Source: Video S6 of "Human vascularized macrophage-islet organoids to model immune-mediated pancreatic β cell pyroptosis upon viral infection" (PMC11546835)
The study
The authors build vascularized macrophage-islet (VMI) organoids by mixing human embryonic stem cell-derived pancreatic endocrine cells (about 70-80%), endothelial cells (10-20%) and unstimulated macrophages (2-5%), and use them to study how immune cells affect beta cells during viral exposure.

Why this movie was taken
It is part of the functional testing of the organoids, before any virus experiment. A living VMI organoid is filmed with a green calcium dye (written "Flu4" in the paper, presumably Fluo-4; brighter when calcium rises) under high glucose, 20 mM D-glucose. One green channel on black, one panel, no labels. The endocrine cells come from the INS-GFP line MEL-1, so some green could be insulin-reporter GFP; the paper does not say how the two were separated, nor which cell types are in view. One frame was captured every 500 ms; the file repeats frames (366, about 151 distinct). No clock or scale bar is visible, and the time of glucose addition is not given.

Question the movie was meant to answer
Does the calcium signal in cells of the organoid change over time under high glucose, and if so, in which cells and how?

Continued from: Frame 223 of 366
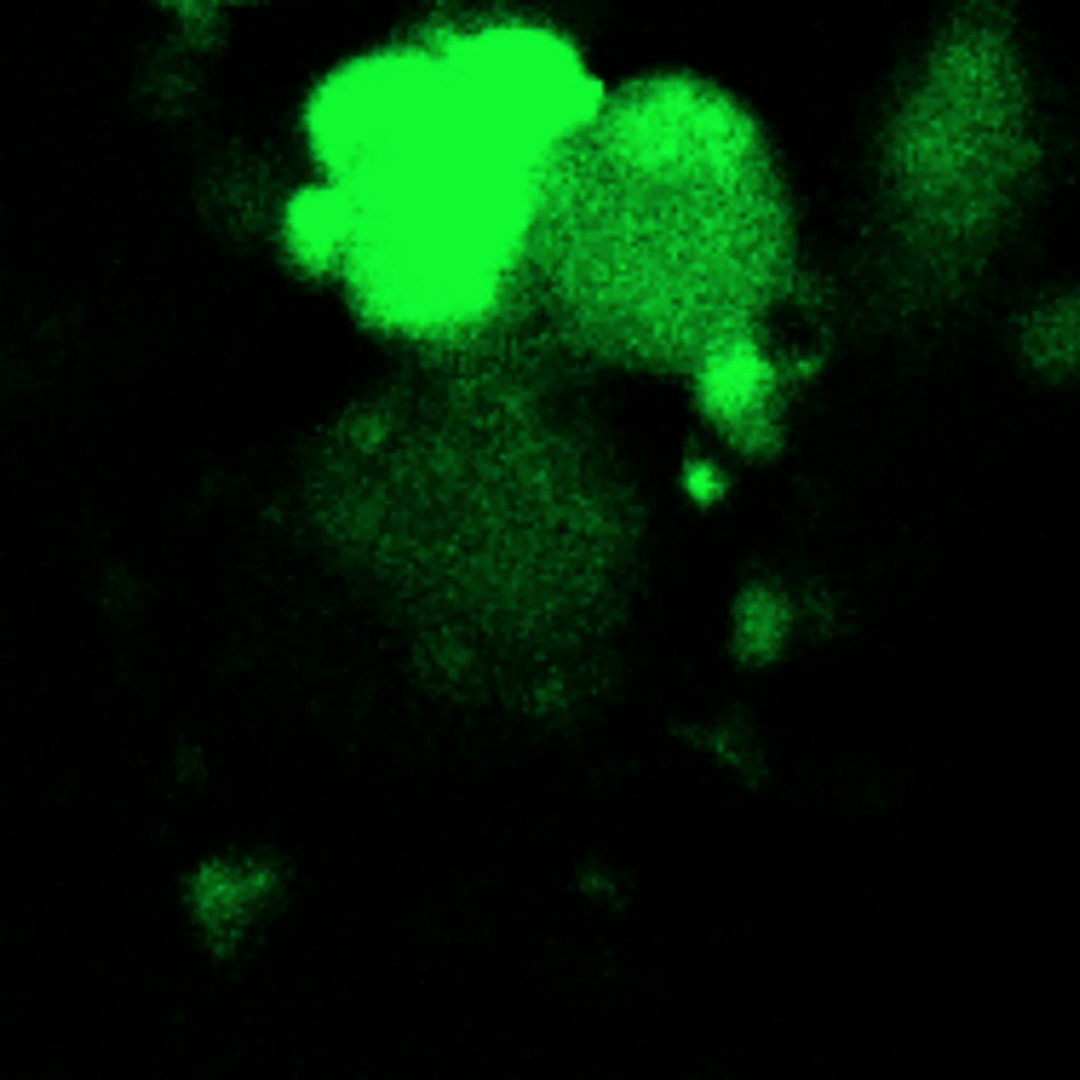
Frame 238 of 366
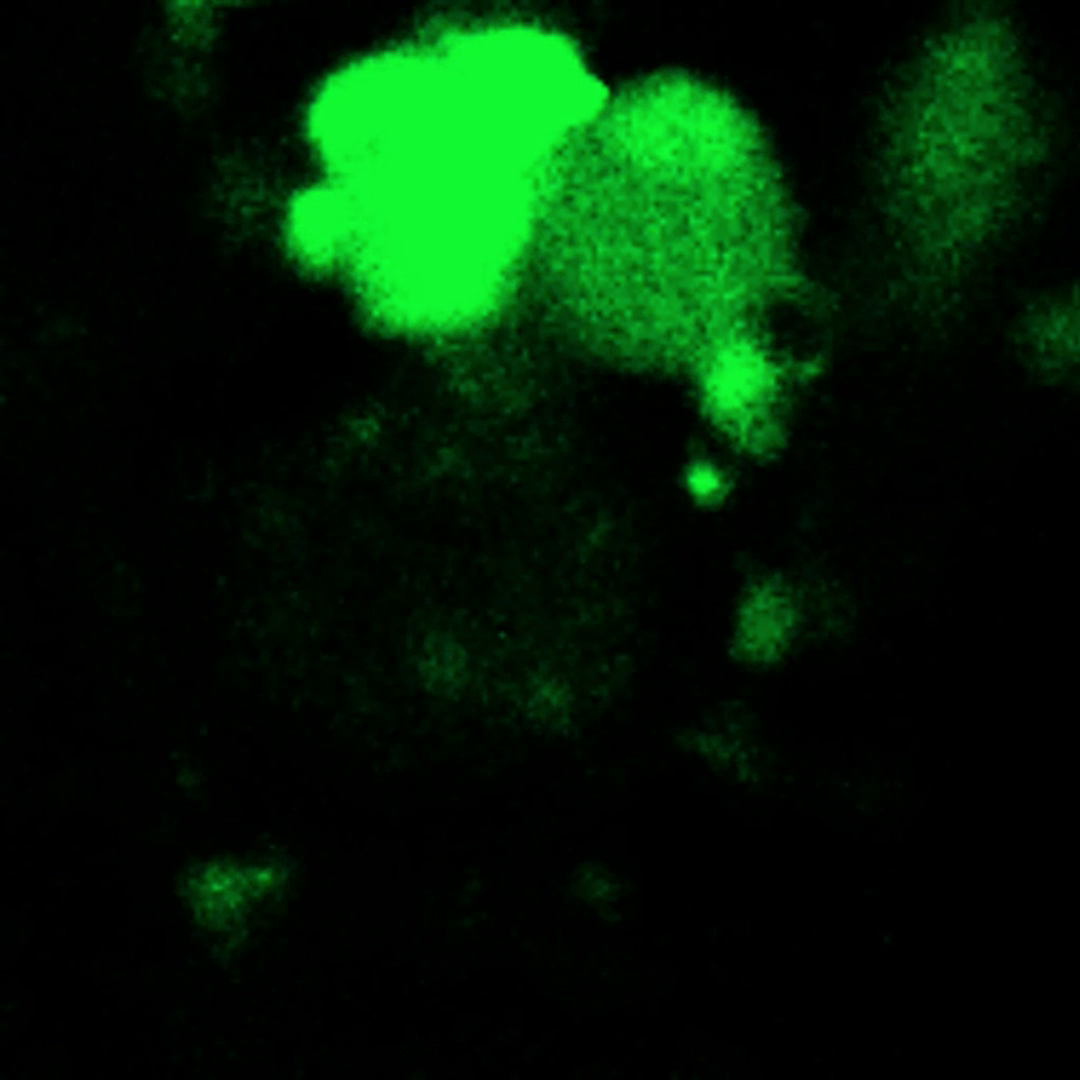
The cell, or joined group, that pulsed is completing its fourth recovery, returning calcium to about its resting level. Its faint haze falls to near background within the first 0.5 s, then barely changes for another 0.5 s, leaving the resting specks. The whole pulse lasted about 1.5 s, the shortest so far, after about 3.5 s for the first and 2 s for the next two. Firing soon after the third recovery therefore did not leave the cell with visibly raised calcium, so its pumps and exchangers are probably still keeping up.

The linking zone also fades but keeps a trace of glow after the main body has darkened. That remainder is probably a separate dye-loaded structure or blur from the saturated cluster, rather than calcium from this pulse.

The rounded body and elongated dim cell show no delayed rise. No fifth pulse has begun 2 s after the fourth rise, which is unsurprising given earlier gaps of about 3-4 s.

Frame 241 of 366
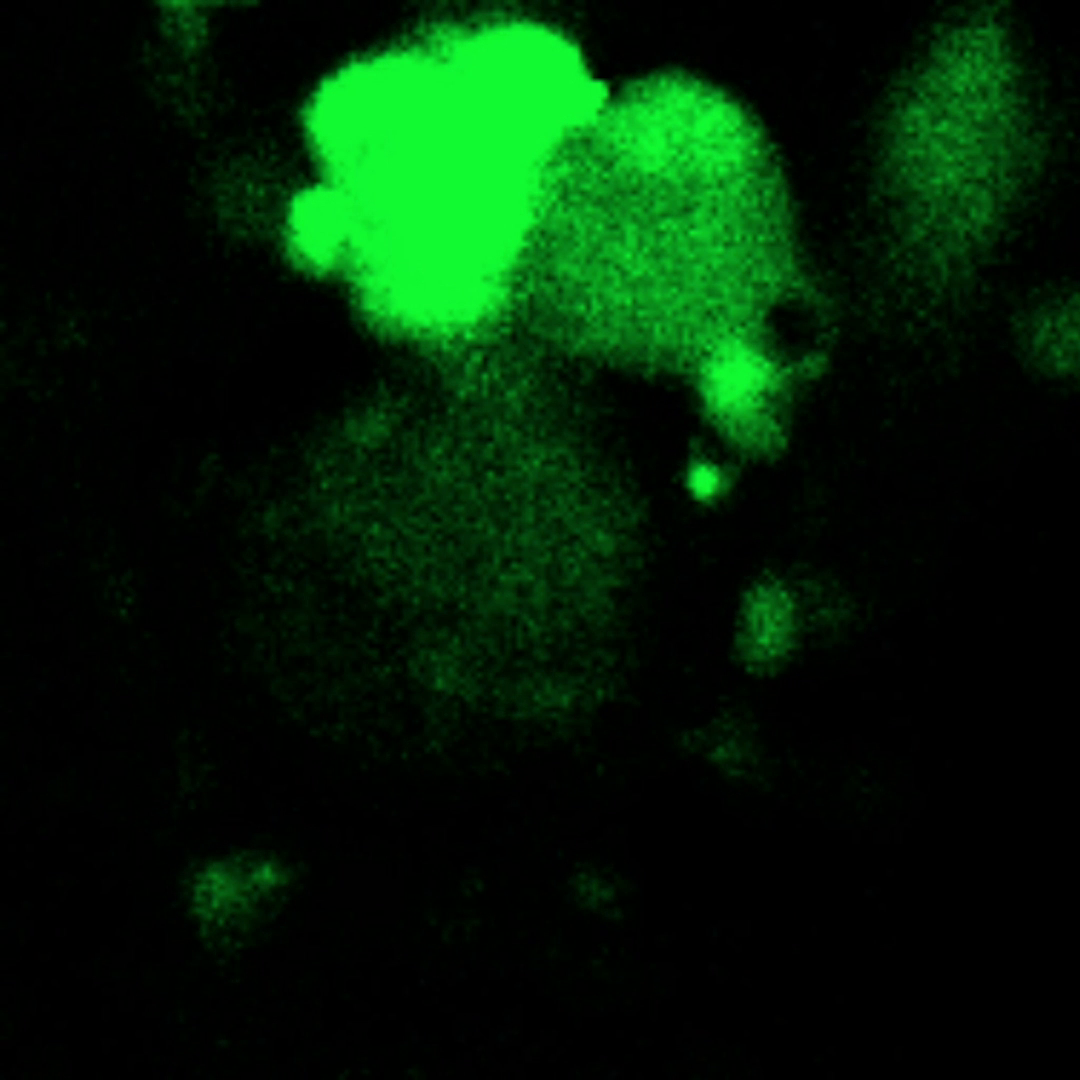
The cell, or joined group, that has been pulsing is raising its calcium again, but only weakly so far. Within 0.5 s a faint, grainy haze spreads through most of its body and partly masks the resting specks, about 2.5 s after the fourth rise. Its core gains only about a seventh of the visible rise in a full pulse. Earlier pulses were near or at the recording's ceiling in their first image, so this is either the first moment of a fifth pulse or a smaller event, such as a brief depolarization opening few calcium channels or a limited ER release. If a full pulse follows, the gaps are shortening, from 4 s to 3 s to 2.5 s.

The haze is stronger in the upper and central part, continuous with the brightening linking zone, and weaker toward the lower flank. Calcium may be rising first on that side, although thicker or more dye-rich cytoplasm there would look the same. The wider dim area beyond the cell's lower border brightens faintly as well, so a neighbour or overlapping cell may share this event, or light may spread into it. The rounded body and elongated dim cell show no clear matching rise.

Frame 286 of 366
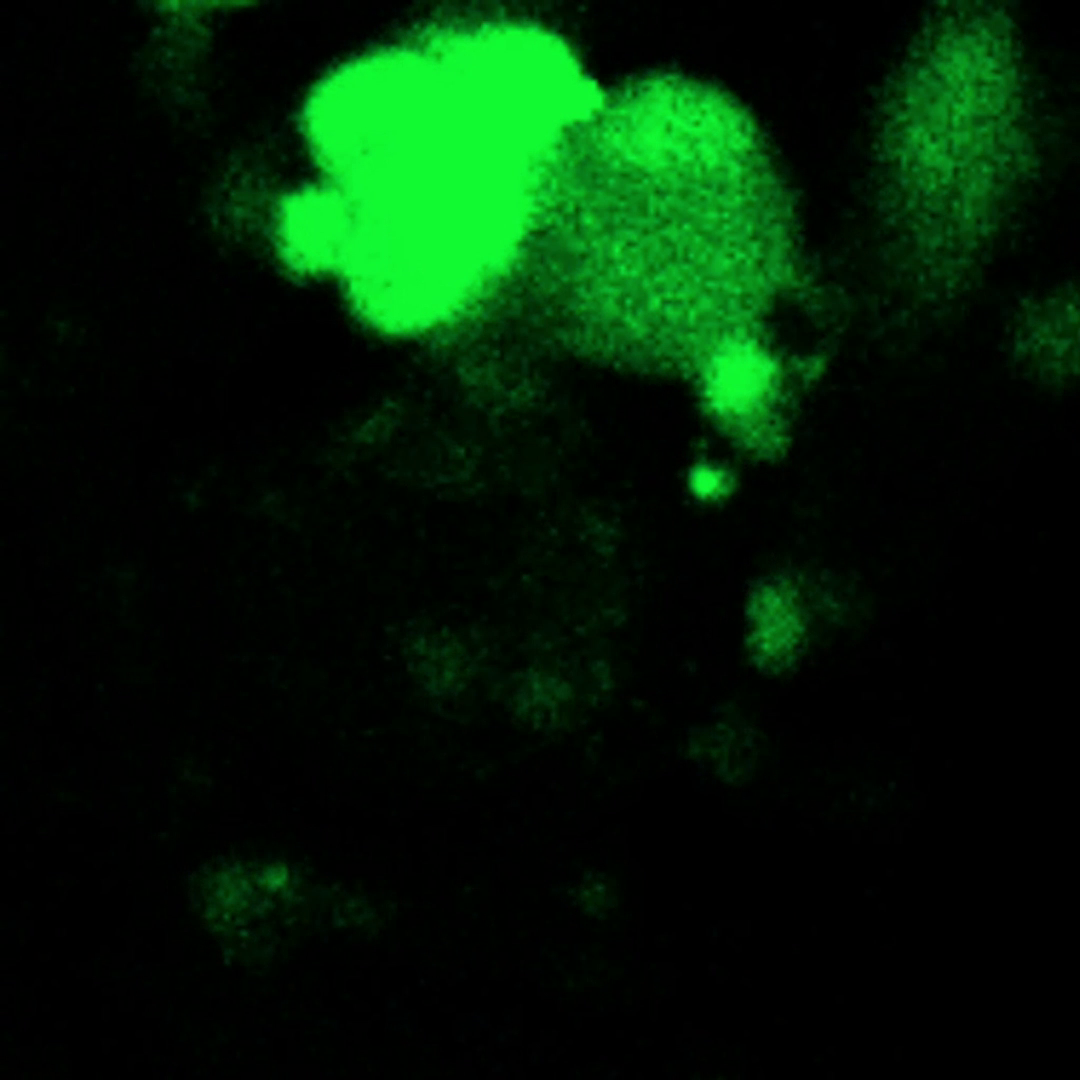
The pulsing cell, or joined group, produced only a small, brief calcium event and then fell quiet. The weak haze is gone within 0.5 s instead of building to saturation, and only the resting specks remain for the next 3 s. Earlier full pulses stayed visible for at least 1.5 s, so a full one hidden between images is unlikely. The suggestion that the gaps might be shortening therefore fails: about 6 s have passed since the fourth full rise, longer than any previous gap.

A failed firing would fit, with too few calcium channels opening to sustain a burst, or ER release stopping early because stores or receptors had not recovered after the closely spaced fourth pulse. Falling drive to the cell is another possibility. The specks persist, so the cell has probably not left focus.

The rounded body shows no pulse. The elongated dim cell brightens slightly and gradually, and a faint body emerges beside the lobe on the cluster's flank. The cluster's lower end narrows at the same time, so a slow shift of the tissue through focus is at least as likely as a slow calcium rise in these cells.

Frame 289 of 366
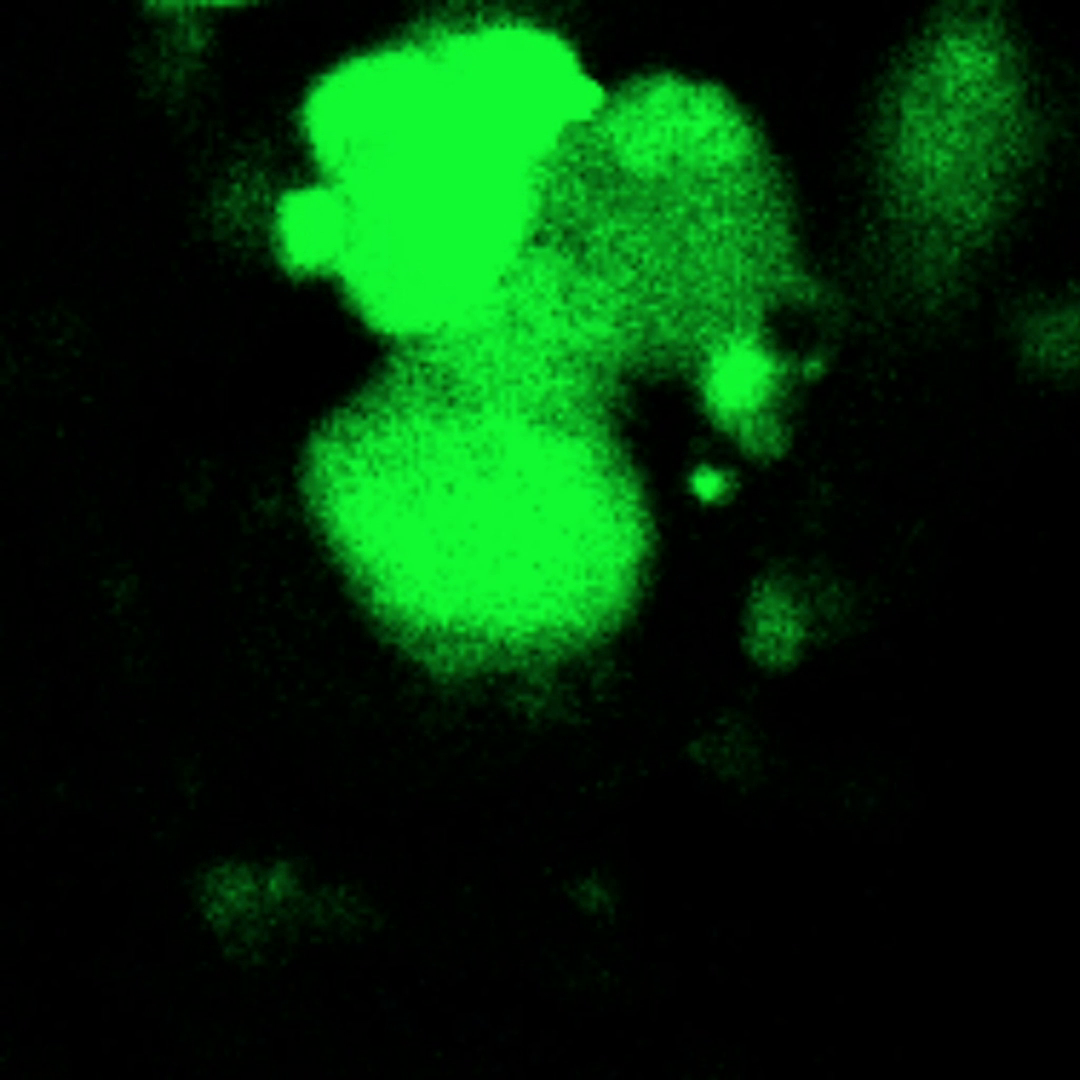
The cell, or joined group, that had fallen quiet has fired a fifth full calcium pulse. Calcium climbs from near rest to about the recording's ceiling across most of its body within 0.5 s, inside much the same borders as before. Lasting loss of excitability, or drive that simply kept falling, now looks less likely.

The rise comes about 6.5 s after the fourth full one but 4 s after the weak event, the same as the first two gaps. The weak event may therefore have been an aborted firing that still restarted the recovery period, for example by engaging potassium channels or partly inactivating IP3 receptors; one such case could be chance.

The linking zone brightens to a high level and fills the notch against the base of the rounded body, through coupling, continuous cytoplasm or blur. The rounded body's main part and the elongated dim cell do not clearly rise, so the pulse remains local, and glucose dependence is still untested.

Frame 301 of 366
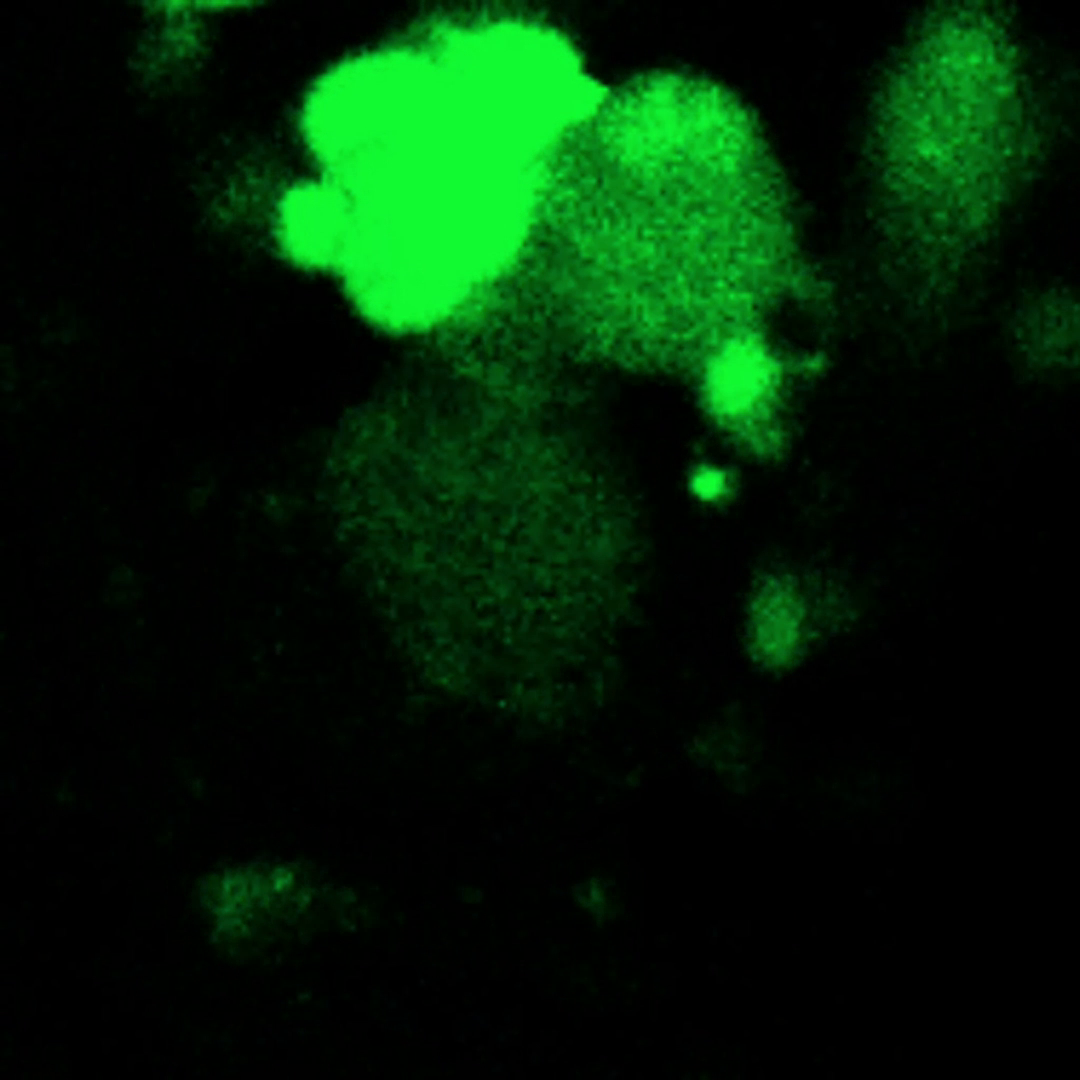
The pulsing cell, or joined group, is ending its fifth full firing and has cleared most of the added calcium within about 1 s, much as after the fourth. It falls from the recording's ceiling to a bright, grainy signal, then to a weak haze still above rest. Influx or store release has probably stopped, leaving pumps and exchangers to remove the calcium, so the long quiet and weak event beforehand did not visibly impair clearance.

The upper part and rim again dim before the core, as in the third and fourth pulses, which supports a fixed difference in thickness or dye content. The linking zone fades with the cell, and the notch beside the rounded body reopens. The wider dim area beyond the cell's lower border stays dark throughout, so this pulse has not visibly spread there.

The rounded body ends slightly dimmer and the elongated dim cell slightly brighter. A slow calcium change in either is possible, but slight outline shifts make movement or focus at least as likely.

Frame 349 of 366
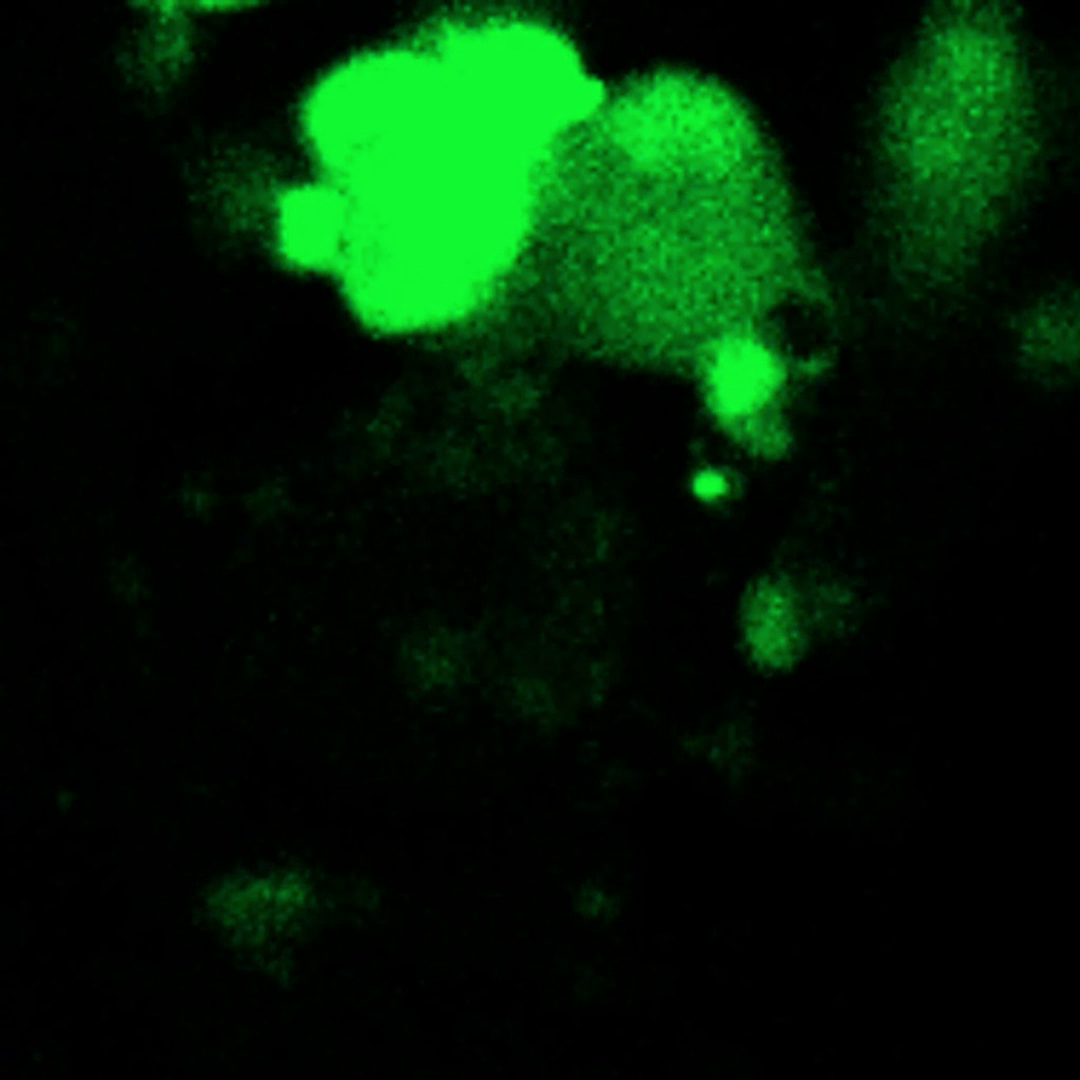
The cell, or joined group, that has been pulsing finishes its fifth recovery while a wider body around it brightens briefly. In 0.5 s the core loses most of its remaining haze as the dim area beyond its lower and outer border roughly triples in signal, forming a broad ring about 1.5 s after the fifth rise. This is a new rise, since that area was dark just before. It has largely faded by the next image, and near rest within about 1.5-2 s. Other dim structures do not change with it, which favours a local calcium event over a focus shift.

The outer area may be another cell, overlapping or wrapped around the pulsing one, that responds late and weakly through gap junctions or a released messenger such as ATP. It may instead be the periphery of the same cell. The same area flickered near the start with no pulse, so it may also act on its own.

The core returns to nearly its usual floor after a pulse of about 2 s, so pumps and exchangers are probably still keeping up. No sixth pulse is visible about 5 s after the fifth rise, beyond the usual 3-4 s gap. Recovery may be longer this time, or drive may be lower. The elongated dim cell holds roughly steady and the rounded body fades slightly, so neither shows a delayed response.

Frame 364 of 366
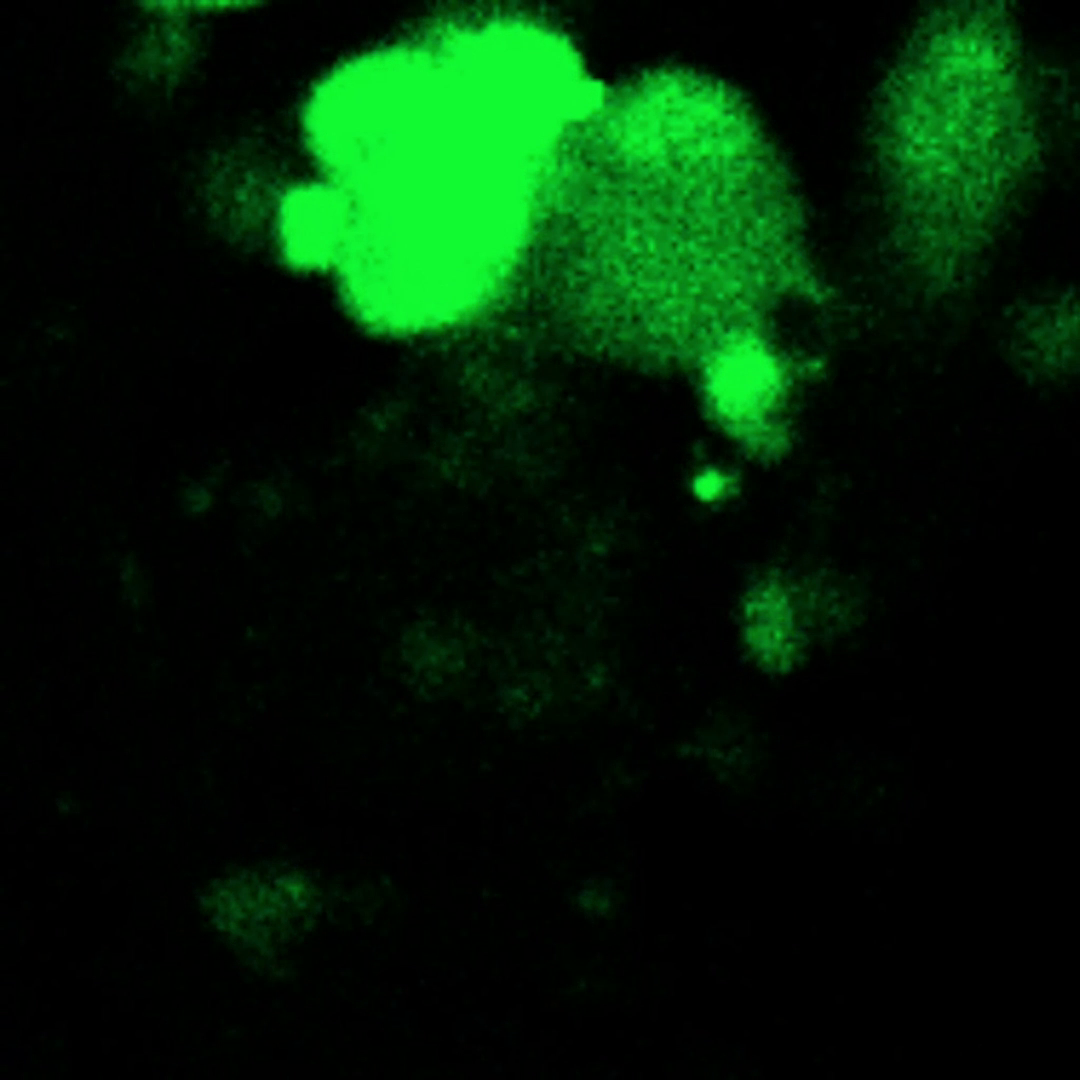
The cell, or joined group, that has been pulsing stays at rest for this last second, its calcium near the usual floor with only the specks and the faint trace in the linking zone visible. About 6 s have now passed since the fifth full rise. The earlier 6.5 s gap between full pulses contained a weak event, but none is seen in this cell here, so this is its longest stretch without a new event since firing began. Slower recovery or reduced drive could explain it, but a pause that ended with the recording cannot show that activity stopped.

The rounded body stays intermediate, though slightly dimmer than at the start, and the elongated dim cell is brighter again. These slow, opposite changes come with shifting edges, so they could be movement through focus or slow calcium change.

Over the movie, then, one local unit fired five full calcium pulses and one weak one, irregularly, while a wider dim body around it flickered faintly at least twice. No other unsaturated neighbour was visibly recruited. This shows dynamic calcium under high glucose, but not beta-cell identity or glucose dependence.

